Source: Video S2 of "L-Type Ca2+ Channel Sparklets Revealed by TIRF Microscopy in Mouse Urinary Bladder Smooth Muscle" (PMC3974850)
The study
The authues image calcium near the cell membrane in intact smooth muscle strips from the bladders of male C57BL/6 mice, using TIRF microscopy, and test how drugs acting on channels, receptors and calcium stores affect brief local signals.

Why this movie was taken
It is the drug half of a pair; Video S1 is the recording without drug. The strip is in R-(+)-Bay K 8644 (1 µM), used here as a blocker of L-type voltage-gated calcium channels, normally applied for at least 15 min (unit missing in the text) before imaging. The urothelium was removed and the serosal side held against the coverslip by a small weight, at 25°C. Grey level is the calcium indicator Oregon Green BAPTA-1 (brighter when calcium rises), seen only within about 100 nm of the glass. Single panel, no printed clock. Recordings were 2000 images at 150 Hz (13.3 s); this file has 2000 frames but only about 500 distinct, so many repeat. Scale bar 10 µm.

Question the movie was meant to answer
With the channel blocker present, are there brief local calcium changes, and if so where and how often?

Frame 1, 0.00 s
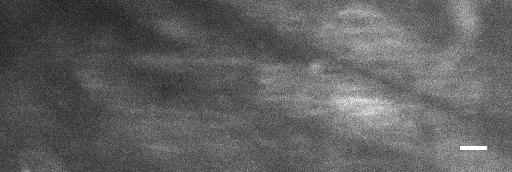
The bladder wall here is detrusor smooth muscle: long, spindle-shaped cells packed in bundles and coupled electrically, so that an action potential can pass between them. In this muscle L-type calcium channels carry the action potential upstroke and admit much of the calcium for contraction. Brief channel openings can also raise calcium locally under the membrane, while ryanodine receptors on the sarcoplasmic reticulum can release stored calcium as sparks, which open BK potassium channels and restrain excitability. Nerve-released ATP, acting on P2X1 receptors, is another possible local source. R-(+)-Bay K 8644, the blocking enantiomer, should remove the L-type share, so any events that remain would point to another source or incomplete block.

At this moment the strip looks like a tissue with no cell-wide calcium surge: Oregon Green BAPTA-1 gives a dim, uneven signal in elongated cells lying roughly parallel, with a dark oblique gap that is probably a space between cells or membrane out of reach of the evanescent field. One cell beside that gap has a brighter patch about 20 µm long. It could be raised calcium, but closer contact with the glass or heavier dye loading would look the same; only a change over time can separate these.

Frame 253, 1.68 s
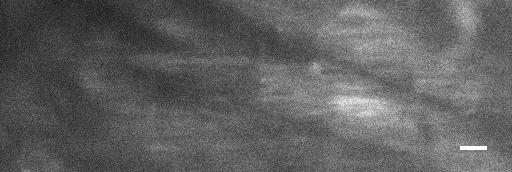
One small membrane site fires a local calcium rise while the rest of the muscle stays mostly quiet. At 0.53 s, in the dim region where the gap runs out beyond the patch, the indicator jumps by about 6.5% within one distinct image (0.03 s), over an area about 5 µm wide. It falls to half in roughly 0.2 s and nears baseline by about 1.2 s. The rise stays in place and no wave leaves it.

The abrupt start suggests that a cluster of channels opened, either in the cell membrane or on the sarcoplasmic reticulum just beneath it. Sparks in an intact gerbil artery fall by half in about 20 ms [PMC3170618], so this slower decay probably means prolonged entry or release, or slow removal. With L-type channels blocked, store release or P2X1 entry are candidates, as is incomplete block; the indicator does not tell them apart.

The bright patch beside the gap keeps its place, extent and brightness, so close contact with the glass or heavy dye loading is its likelier cause.

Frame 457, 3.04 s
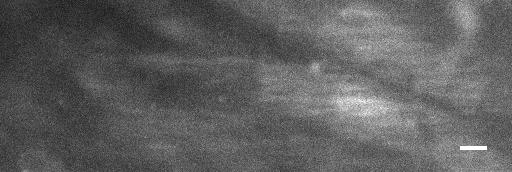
The cell across the gap from the patch now produces the broadest local calcium rise so far. From about 2.29 s its membrane brightens over roughly 16 by at least 12 µm, cut off by the edge of the field; the signal peaks at 2.35–2.40 s, about 8% above rest, is halved by about 2.5 s and is back to baseline by about 2.8 s. It fills only part of the cell, shows no moving front and does not enter the cell with the patch, so it does not look like an action potential, which would raise calcium along the whole cell.

The rise takes about 0.1 s and covers far more membrane than one channel cluster would, so it is probably a group of release sites or P2X1 receptors acting together; a burst of unblocked L-type openings is less likely but possible. A smaller rise, up to about 7%, appears near 2.1 s in a cell at the edge of the field on the patch side of the gap and lasts about 0.1 s.

The patch and the border of the gap hold their positions, so these rises are not tissue sliding against the glass. Calcium signalling therefore persists in the presence of the L-type blocker.

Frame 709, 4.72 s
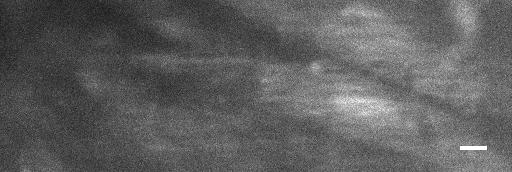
The cells now fire smaller, tighter local calcium rises at separate places. At about 3.08 s a spot on the far border of the gap rises by about 6–7% over roughly 4 µm and lasts about a quarter of a second. At 3.84 s a weaker one, about 5% and 0.1 s long, appears at the end of the patch-bearing cell, away from the patch. At about 3.9 s the edge-of-field site that rose near 2.1 s rises again. None spreads along its cell or into a neighbour.

A return to the same place suggests a fixed cluster of channels or a fixed release site, not calcium drifting in from elsewhere. The small footprint fits a spark, a small group of P2X1 receptors or a few L-type channels that escaped block.

The bright patch and the compact spot about 4 µm wide at the gap's edge do not behave like this: they stay at much the same brightness with no jump and decay, so they are probably dye-rich structures or points of close contact with the glass.

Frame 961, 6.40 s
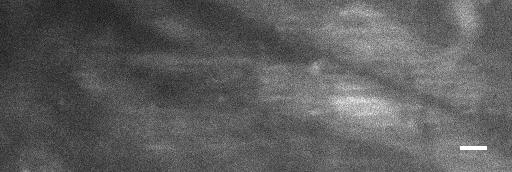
The site at the far end of the gap fires twice in quick succession. After nearly five seconds without a clear rise it jumps by about 5–6% at 5.23 s, starts to decay, then jumps again by about 6% at 5.57 s, in the same small area. Each jump takes one distinct image and each decay a few tenths of a second, as at 0.53 s. A site that fires again before it has recovered is unlikely to have emptied its calcium supply, so this may be entry from outside or release from a store that is only partly drained.

Other membrane is active too. A rise of about 6%, 0.1 s long, occurs at 4.77 s at the patch's far edge; the edge-of-field site rises again between 5.4 and 5.7 s, close in time to the gap-end site some 18 µm away, perhaps by chance. In the dimmer cells a fainter rise of about 3% builds from about 6.0 to 6.2 s and is gone by 6.4 s; its slow start suggests a deeper or more diffuse source.

The two faint points in those cells persist throughout, so they are probably fixed structures.

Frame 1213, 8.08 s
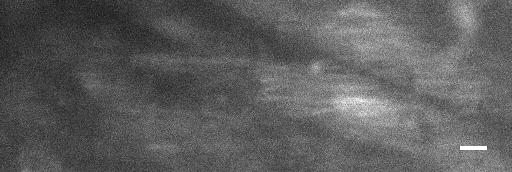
The muscle keeps producing scattered local calcium rises. At 6.75 s a site below the patch, at the border of its cell, rises by about 8% over 3–4 µm and lasts roughly 0.15 s. At 7.15 s a weaker rise, about 7% and 0.1 s long, appears in the dimmer cells. At 7.71 s the site at the gap's far end fires again: a jump of nearly 7% within one distinct image, then a slow fall, with the signal still about 2–3% up at 8.08 s. The edge-of-field site may rise slightly at about 7.8 s.

This is the fourth jump at the gap-end site. The gaps between them, about 4.7, 0.3 and 2.1 s, are irregular, which fits openings or transmitter packets arriving at random better than a pacemaker. Its calcium stays up longer this time, so entry or release probably continues for some time after the first opening.

The patch and the compact spot at the gap's edge show no such jumps. L-type block has therefore not silenced this membrane, and sparks, P2X1 entry and residual L-type openings all remain possible.

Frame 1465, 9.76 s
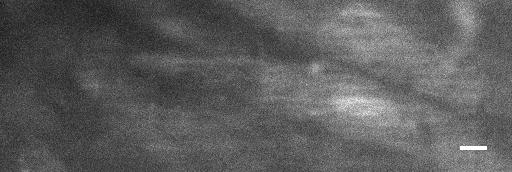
The cell across the gap fires again, close to where it rose near 2.4 s. From 9.12 s its signal climbs to about 6–9% above rest by 9.17 s at a centre some 5 µm from the earlier one, halves within about 0.1 s and keeps a weak tail of 2–3% until about 9.6 s. It covers only about 20 µm² at its peak, much less than the first, so a similar stretch of membrane can give both broad and tight rises, probably because different numbers of channels or release sites take part.

The gap-end site fires at 9.28 s, by about 5%, and rises again near 9.5 s. Shorter rises of about 6% and 0.1 s occur at 8.3 s near the end of the patch-bearing cell, close to the 3.84 s rise, and at 9.39 s beyond the patch; the edge-of-field site rises again at about 8.9 s. The activity is thus local and recurrent, with no wave along a cell or between cells.

The streak in the dimmer cells and the striations beside the patch show no lasting change. Several fixed sites remain able to raise calcium with the L-type blocker present.

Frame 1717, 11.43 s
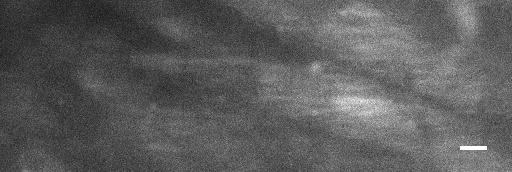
The muscle is quieter in this interval but still not silent. Near the end of the patch-bearing cell, a local rise peaks at about 10.17 s, some 7–8% above rest over roughly 4 µm, and lasts about 0.1 s. It lies within about 7 µm of the rises at 3.84 and 8.3 s, so this end of the cell holds a small group of active sites, or one site seen at slightly different centres. The gap-end site returns to baseline and does not fire.

Under these brief rises the indicator signal declines slowly and almost evenly in all cells and in the dark gap, about 4% since the start. Such a uniform fall is most simply bleaching of the dye, though a slight fall in resting calcium is not excluded. The patch and the compact spot follow the same slow course without jumps.

A lull of under two seconds says little about the drug, because these sites have fired at irregular intervals throughout.

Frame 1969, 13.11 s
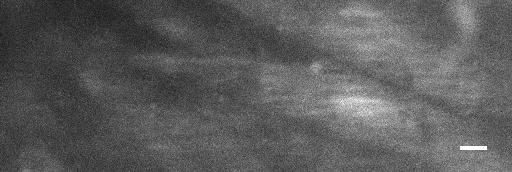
The gap-end site fires once more, at 11.97 s, with its largest jump so far: about 7% within one distinct image, halved in roughly 0.15 s and near baseline by about 12.7 s. The same small area has now jumped six times clearly, at 0.53, 5.23, 5.57, 7.71, 9.28 and 11.97 s, each time with an abrupt start and a slower decay, as a fixed cluster of channels or a fixed release site would do. A weaker rise, about 5% and 0.1 s long, follows at 12.51 s near the edge of the field on the patch side of the gap.

No cell brightens along its whole length and none visibly shortens, as expected if blocked L-type channels cannot carry an action potential. The block therefore goes with local calcium signals but no whole-cell signal in this recording.

The patch and the compact spot have lasted about 13 s without a jump, so fixed dye-rich or close-contact membrane remains the best reading. The repeated rises need another source than fully blocked L-type channels: sparks, P2X1 entry or incomplete block.

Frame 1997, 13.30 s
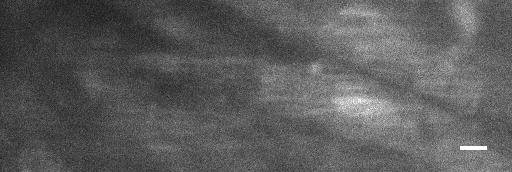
The smooth muscle cells stay quiet through the last 0.19 s: no local calcium rise stands out from the flicker, and none spreads along a cell or to a neighbour. The gap-end site, which last fired at 11.97 s, is near its resting level and does not jump again.

This pause is expected by chance: detected rises have come at between one and two per second across the whole field, so a gap of 0.2 s is ordinary. A weak rise could also be hidden, because most transients of a few percent are lost in the noise here.

The patch and the compact spot at the gap's edge vary only within the flicker, so neither behaves like the sites that fired earlier.

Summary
Detrusor smooth muscle cells contract when action potentials open L-type channels and admit calcium. Brief L-type openings, ryanodine-receptor sparks and P2X1 entry can each raise calcium locally under the membrane, before diffusion, buffering and pumping remove it. Here R-(+)-Bay K 8644 should remove the L-type share.

The cells did not fall silent: about 20 weak local rises, mostly 5–8% above rest, appeared and faded in 13.3 s. One site at the far end of the gap jumped at 0.53, 5.23, 5.57, 7.71, 9.28 and 11.97 s, each time within about 0.03 s and with a decay lasting several tenths of a second or longer. The cell across the gap gave a broad rise near 2.4 s, about 16 by at least 12 µm, and a tighter one at 9.17 s. Most of the others were about 4–5 µm wide and lasted about 0.1 s. None travelled along a cell or into a neighbour, no cell brightened along its length, and none visibly shortened. The patch about 20 µm long and the compact spot of about 4 µm stayed bright without jumps, so close contact or dye-rich structure is likely. A slow, nearly uniform fall of about 5% is probably bleaching.

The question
Yes: brief local calcium changes remain with the blocker present, at about 1.5 per second over a field of roughly 190 by 64 µm. They recur at the gap's far end, at a site at the field's edge, near the end of the patch-bearing cell and in the cell across the gap. The rate is a minimum, because transients of a few percent are mostly lost in the noise.

The undrugged recording, Video S1, shows the same field. By the same measure it has more events (34 against 13 clear single peaks, some repeats at weak sites uncounted in both), its peaks are nearly twice as large (median 8% against 4.5%) despite higher noise, and one cell brightens along its visible length at about 5.4 s, which no cell does here. The drug recording therefore has fewer, weaker local rises and no whole-cell rise, as expected if L-type channels supply much of the activity. One pair of recordings cannot exclude run-down or chance, and the movie does not identify the source of the remaining rises: store release, P2X1 entry or incomplete block.

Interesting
1. The gap-end site jumps abruptly but decays far more slowly than sparks in an intact gerbil artery, which halve in about 20 ms [PMC3170618]. It could be P2X1 receptors under a nerve varicosity, a store release site, or L-type channels that escaped block. Confidence is low. A P2X1 blocker, ryanodine and calcium-free solution, each at the same site, would separate these.

2. The cells on both sides of the gap carry lengthwise striations, a few micrometres apart. They could be membrane folds, or rows of caveolae alternating with dense plaques, which hold the membrane at different distances from the glass. Confidence is low. A membrane dye in TIRF, then caveolin-1 and vinculin staining, would test this.

3. The compact spot at the gap's edge is present with and without the drug and never jumps. A fixed structure, such as a dye-loaded organelle or contact point, is likely; a nerve varicosity is possible. A calcium-insensitive dye and nerve staining would test this.

4. A curved, bright band, about 6 µm wide, runs across the main cell axis near the cells beyond the gap, also in both recordings. It could be a muscle cell from another bundle, an interstitial cell or a nerve bundle. Confidence is low. Staining for smooth muscle myosin, PDGFRα and a neuronal marker would separate these.

